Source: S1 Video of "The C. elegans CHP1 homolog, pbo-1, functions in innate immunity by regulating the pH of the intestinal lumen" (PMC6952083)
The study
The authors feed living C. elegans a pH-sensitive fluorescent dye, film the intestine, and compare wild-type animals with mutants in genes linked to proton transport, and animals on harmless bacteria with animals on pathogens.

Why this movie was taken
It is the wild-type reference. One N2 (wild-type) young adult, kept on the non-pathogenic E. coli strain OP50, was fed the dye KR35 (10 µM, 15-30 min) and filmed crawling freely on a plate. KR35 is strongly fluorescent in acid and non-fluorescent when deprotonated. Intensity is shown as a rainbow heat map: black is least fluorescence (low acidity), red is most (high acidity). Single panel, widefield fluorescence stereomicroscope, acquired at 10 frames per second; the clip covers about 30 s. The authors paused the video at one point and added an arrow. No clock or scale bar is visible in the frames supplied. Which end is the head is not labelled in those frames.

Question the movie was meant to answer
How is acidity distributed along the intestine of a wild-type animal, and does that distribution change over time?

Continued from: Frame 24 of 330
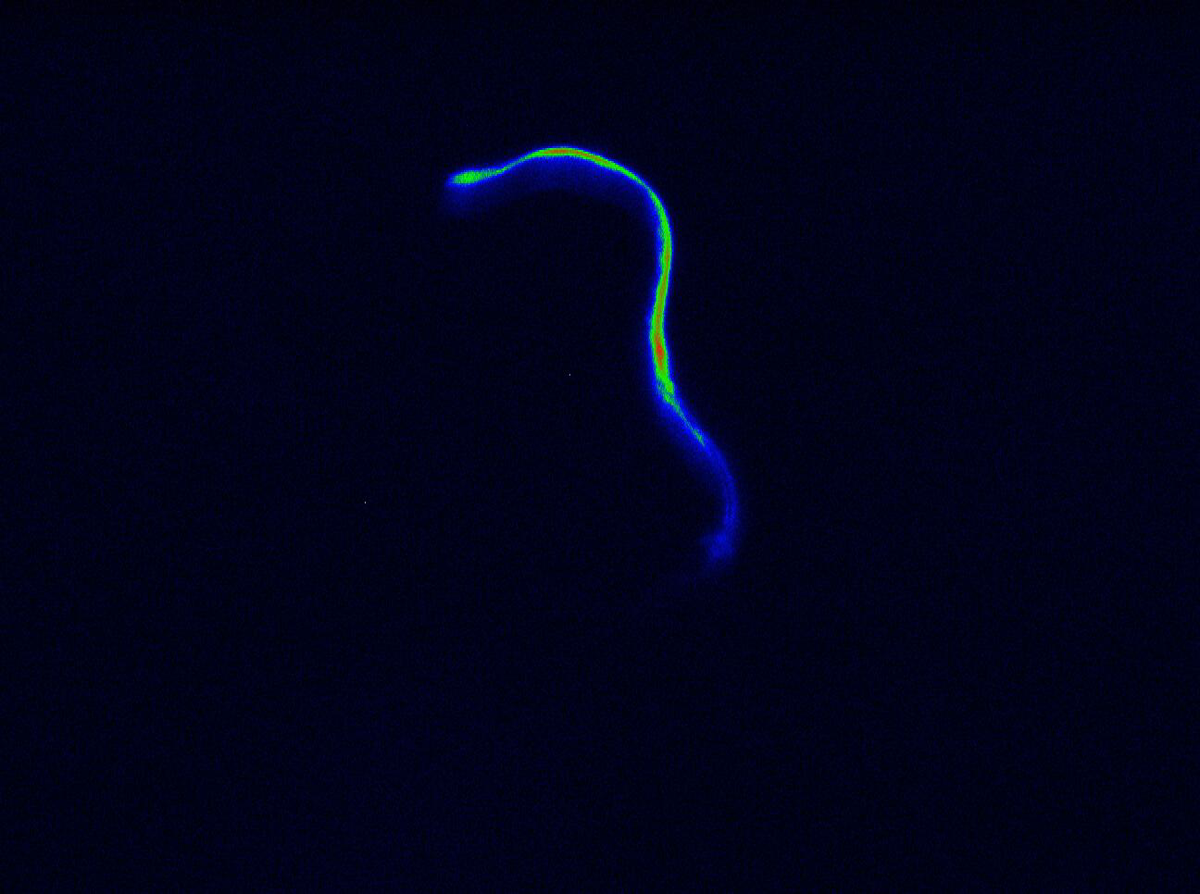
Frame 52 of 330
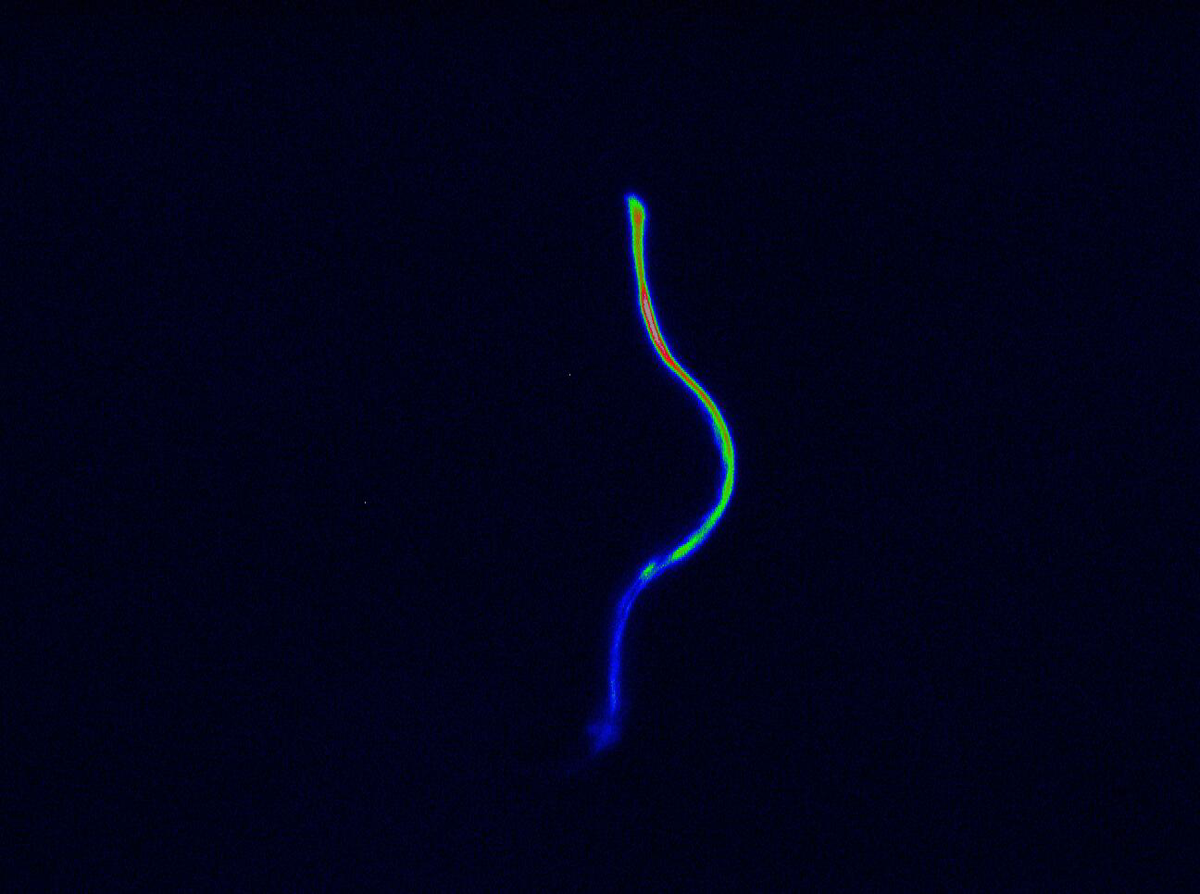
The worm crawls forward steadily while its strongest KR35 signal shifts toward the presumed rear of the gut. The body threads about a third of its visible length along its own track, with the weak end leading and building a new bend, so that end is very probably the head.

The strong spot behind the steep fall fades within about a second, so the earlier anterior rise was brief. KR35 instead climbs in the posterior stretch and fills the mid-gut just ahead of it, and the thin neck before the blunt-end pocket disappears. Part of the first brightening is recovery from blur, but the signal keeps growing in the sharp frames, to the top of the heat map. Backward redistribution of acidic fluid or a change in focus could explain this; posterior acidification is also possible.

Forward of the mid-gut, signal thins at the bend, then partly recovers. A faint streak near the terminal patch brightens and fades, perhaps a little fluid displaced forward. The most anterior gut otherwise stays weak, with no sustained anterior acidification.

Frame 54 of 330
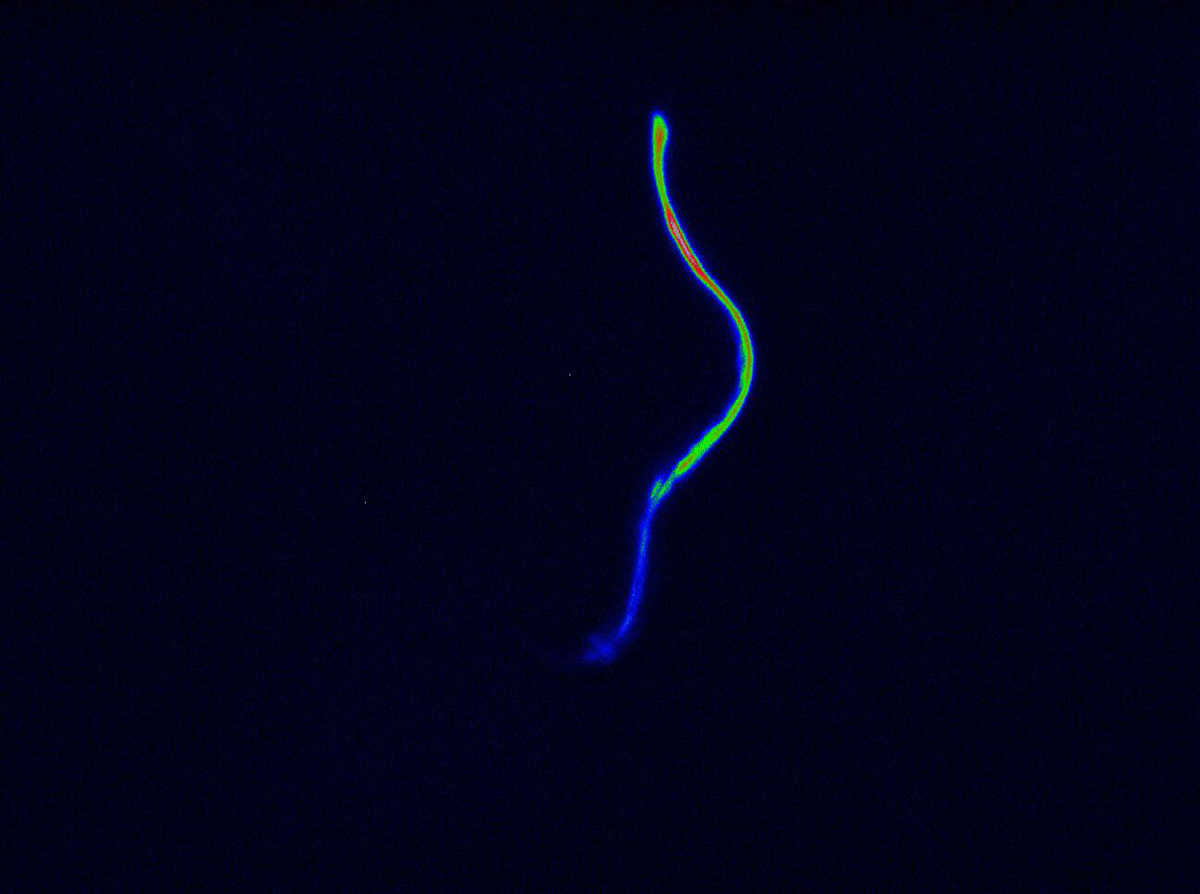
The gut keeps its posterior-weighted acid pattern through another jolt. The lumen doubles and dims for 0.1 s, then sharpens with KR35 back at the top of the heat map in the same posterior stretch. The blunt end, the steep fall and the terminal patch are all displaced by similar amounts, as in passive transport. The recent posterior rise was therefore not a momentary flicker, although signal near the top of the scale can hide further increases.

The lumen just behind the fall looks slightly fuller and brighter. At the fall itself, the short streak now resolves into two parallel streaks while the neighbouring gut stays single and sharp. Image doubling is thus unlikely; acidic fluid probably lies along two sides of a flattened or partly filled lumen. This may be a small local shift of contents, but the presumed anterior gut beyond remains weak, so no anterior acid transition has begun. The head end bends further to one side, consistent with continued steering.

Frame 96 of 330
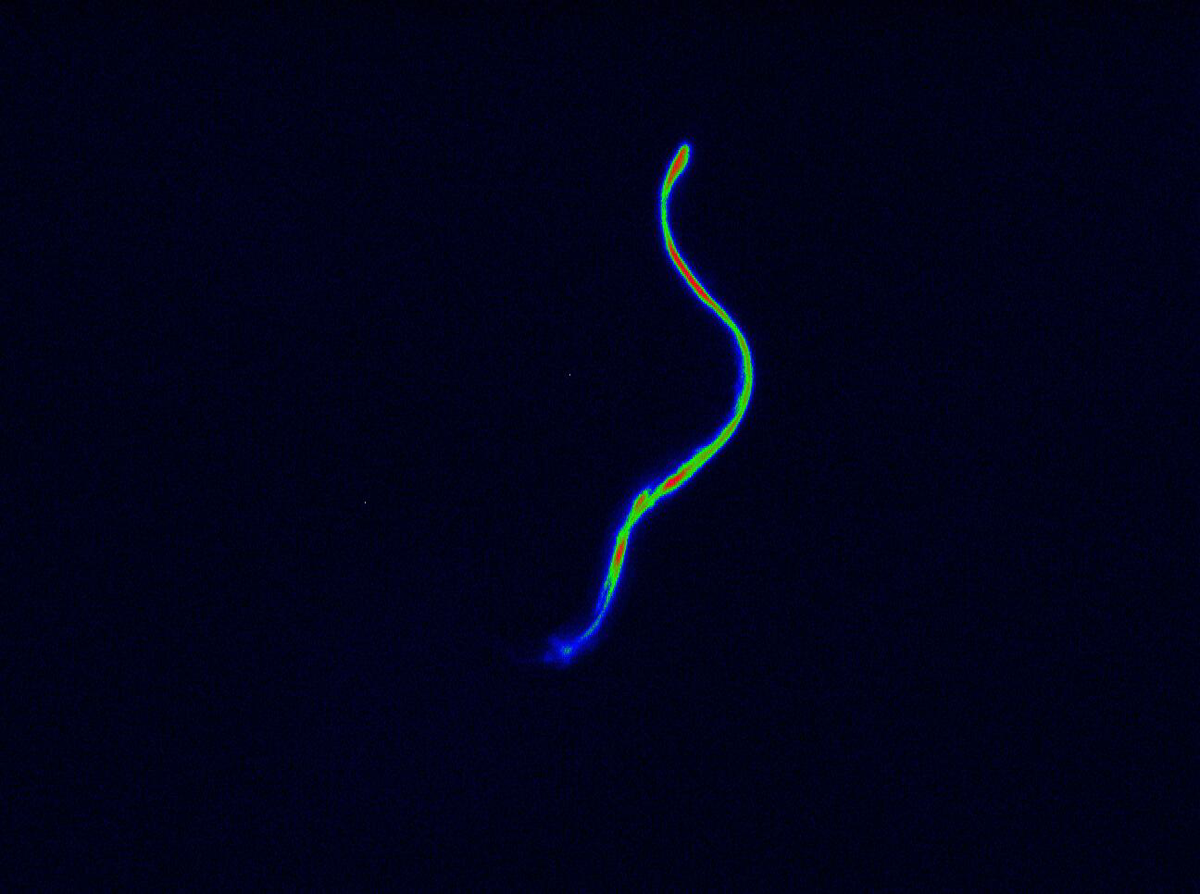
Strongly fluorescent, acidic fluid surges into the anterior gut and then partly withdraws: the first clear anterior acid surge in this movie. During the first two seconds KR35 strengthens in the mid-gut and waxes and wanes behind the steep fall. Then, within about half a second, it fills the weak segment to the terminal patch, which lights up sharply and marks the probable front of the intestine. Signal drops at the same time in the posterior stretch and in a thinned mid-gut bend. That exchange and speed favour fluid displaced forward by squeezing over pumping of new protons in place, although rapid acidification could add to it. The patch fades about 1.2 s after lighting and posterior signal recovers, while the near part of the anterior gut stays bright.

The worm begins to back along its track about 0.1-0.2 s before the front fills and moves forward again as the patch fades. That match makes squeezing by the reversing body a likely cause. The posterior never empties, the gut does not shorten, and the patch stays lit for less than the 3-7 s reported for the once-per-cycle maximum anterior transition (PMC9374441). This is therefore probably not a full defecation-cycle transition, and I see no expulsion.

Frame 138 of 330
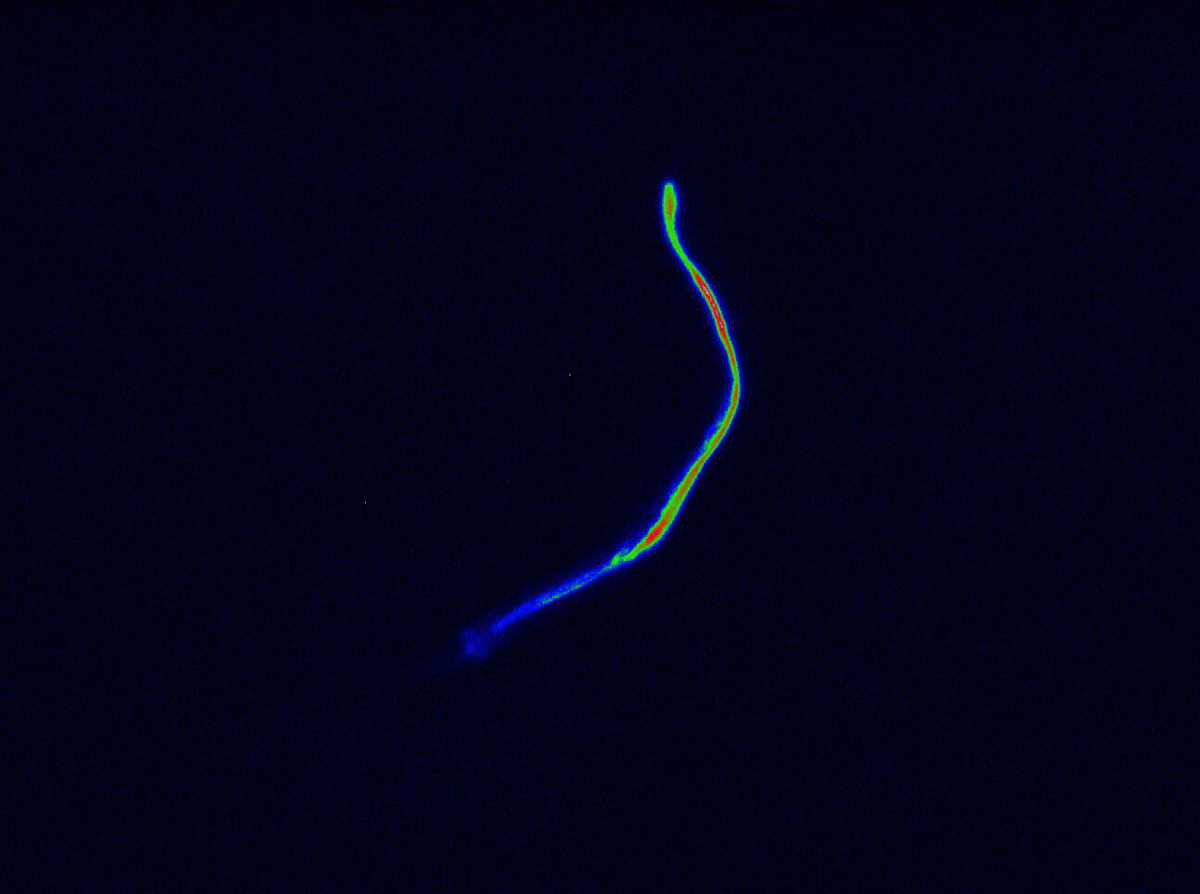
The anterior acid surge ends, and the gut resets to its resting pattern. Within the first 0.7 s, the near part of the anterior gut, which had stayed bright after the patch dimmed, loses most of its KR35 signal. The steep fall reappears at about the same distance behind the patch as before the surge, which suggests a lasting boundary, perhaps a narrow or closed stretch of lumen. Signal strengthens in the mid-gut behind it, so acidic fluid probably drained backward, although rapid neutralization in the front could contribute.

For the remaining 3.5 s the pattern holds, with strong posterior and mid-gut stretches and a weak front. The spot behind the fall waxes and wanes, and a faint anterior streak comes and goes, too weak for a second surge. The pocket at the blunt end drops to intermediate signal, perhaps through changed filling; I see no expulsion. The worm advances slightly, then nearly stalls while its head keeps swinging, without another sustained reversal.

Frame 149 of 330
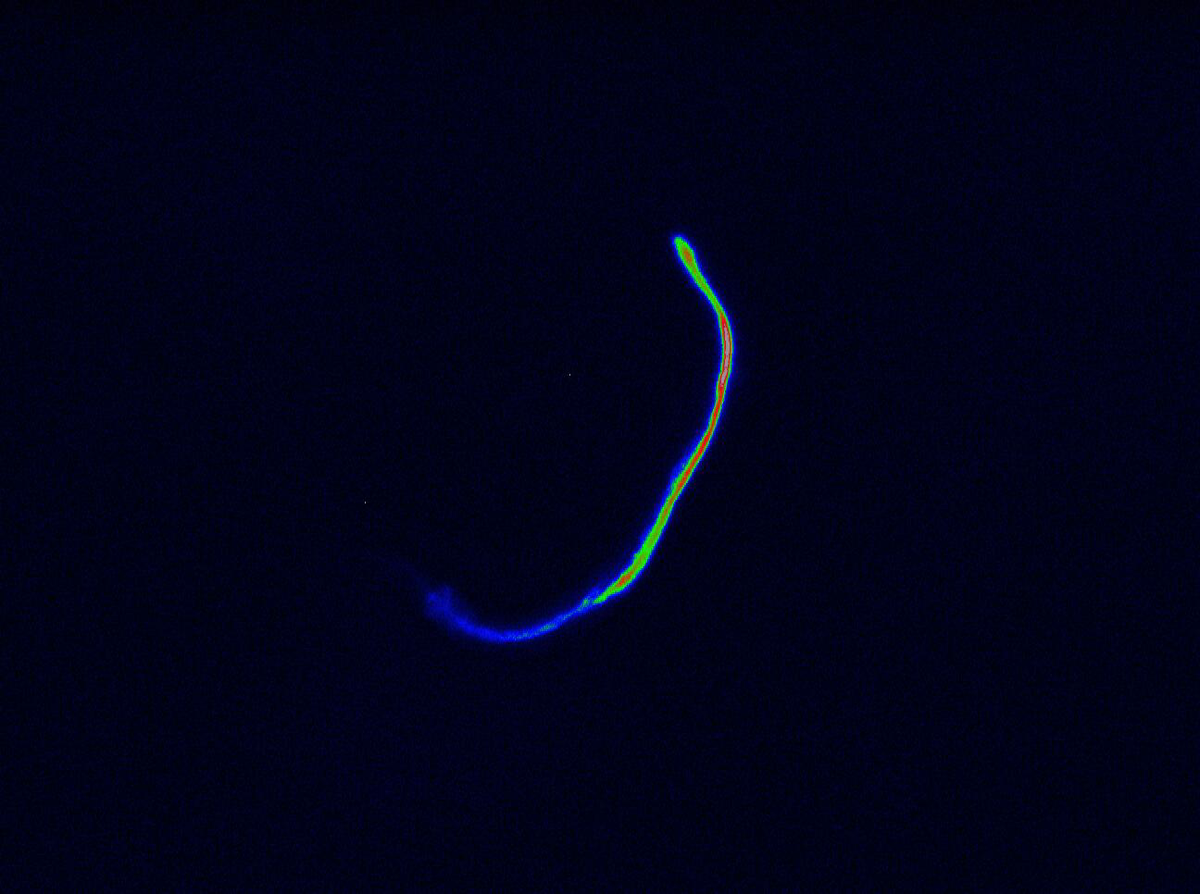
The gut shifts its strong KR35 signal back toward the posterior and mid-gut as the worm resumes forward crawling, about a tenth of its visible length in 1.1 s. In the first half second, a faint streak in the anterior gut strengthens almost to the terminal patch, then fades. The patch never lights, so this is a small forward leak of acidic fluid, or perhaps a focus change as the head bends, and not a second anterior transition.

As the streak fades, the spot behind the steep fall weakens and only slightly recovers. Meanwhile the posterior stretch brightens past the top of the heat map, the dip just ahead of it fills, and the blunt-end pocket partly regains signal. These opposite changes resemble the earlier backward shift during crawling and favour fluid moving along the lumen, with body bending probably helping to squeeze it. Some posterior acidification remains possible. The fall itself persists, again suggesting a lasting boundary.

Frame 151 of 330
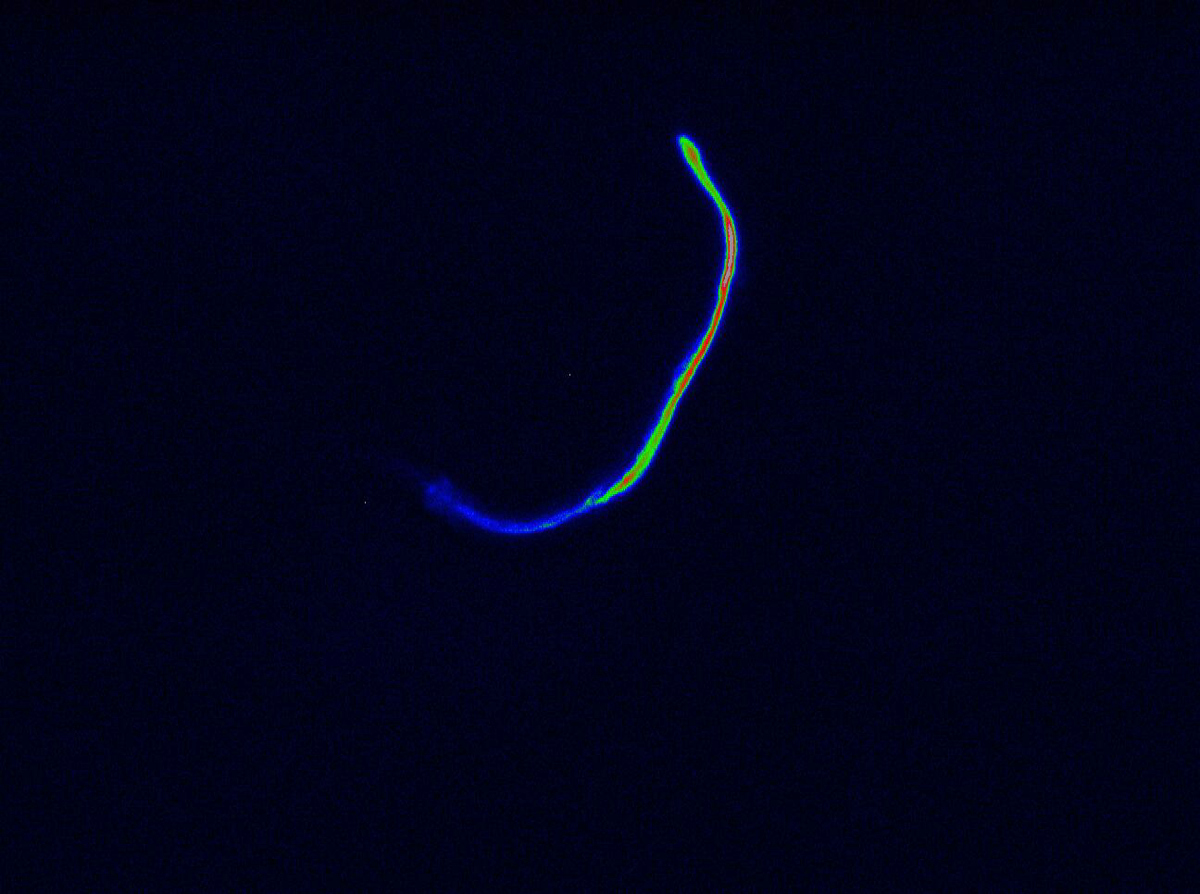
The gut holds its posterior-weighted acid pattern across these 0.2 s, and nothing in its physiology visibly changes. The worm is carried sideways once more: the blunt end, the steep fall and the terminal patch all move by nearly the same distance while the bends persist, which fits another plate movement. Midway the lumen doubles into a brighter and a fainter copy, because it spent more of that exposure in one position, so the dimming is not a loss of acid.

Once sharp, KR35 is again past the top of the heat map in the same posterior stretch, strong in the mid-gut and weak in the anterior gut. The recent backward shift of signal has therefore persisted so far. The small fork of signal at the fall also looks the same before and after the jolt, which supports a real feature of the lumen or its contents there. The faint tip ahead of the patch swings slightly, consistent with continued head movement.

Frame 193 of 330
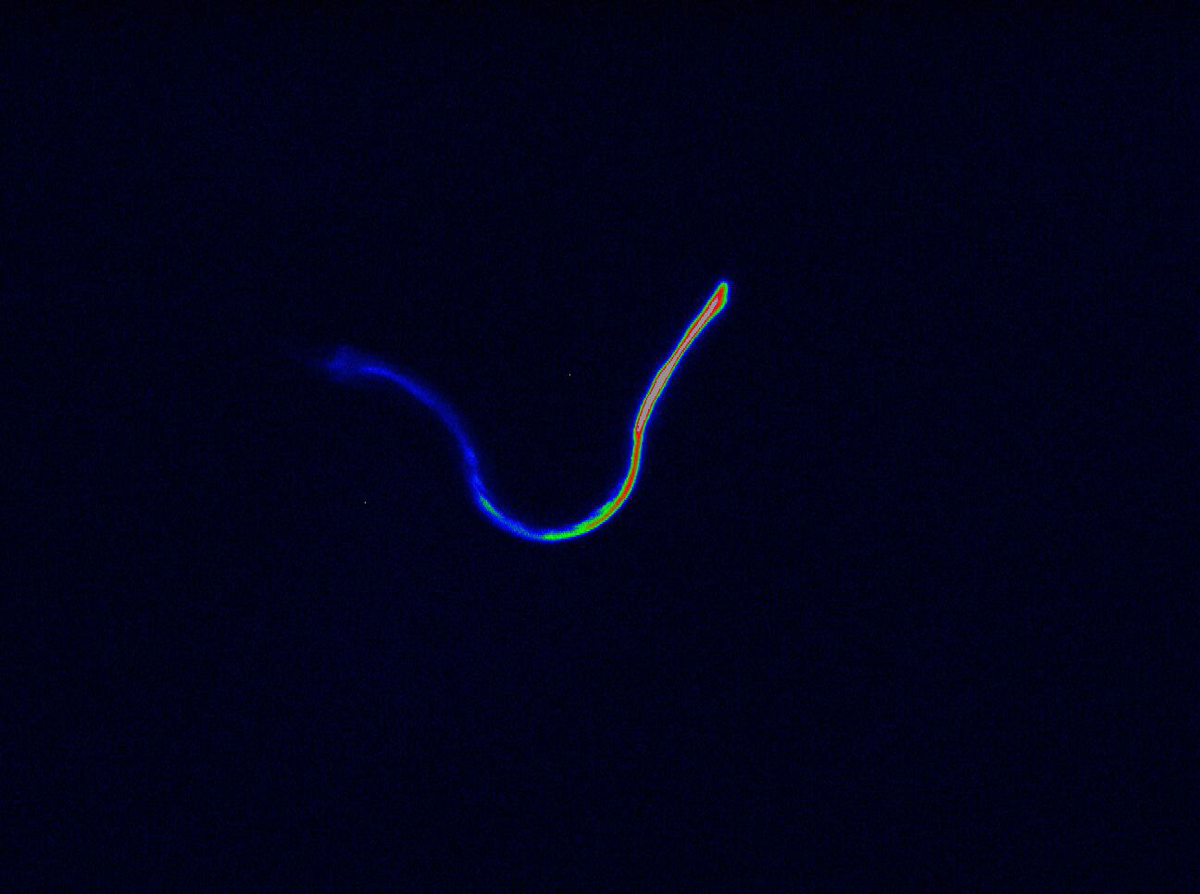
The gut concentrates its acid signal still further in the posterior while its front stays weak, so no second anterior transition has begun. As the worm crawls about a quarter of its visible length in 4.2 s and swings its head into a deep new bend, KR35 exceeds the top of the heat map over a growing posterior stretch. The front edge of that stretch keeps its distance from the blunt end; growth is mainly rearward, and the once-intermediate terminal pocket joins it after about two seconds.

Meanwhile, the spot behind the steep fall fades and the gut there thins to patchy streaks, recovering only partly. Backward movement of fluid could explain both changes, but the sustained posterior gain makes added acidification there more plausible than before; bending, filling and focus still contribute. The fixed front edge probably marks a narrowing or a difference in contents. The anterior fall also stays with the tissue through the sharp bend, and I see no expulsion.

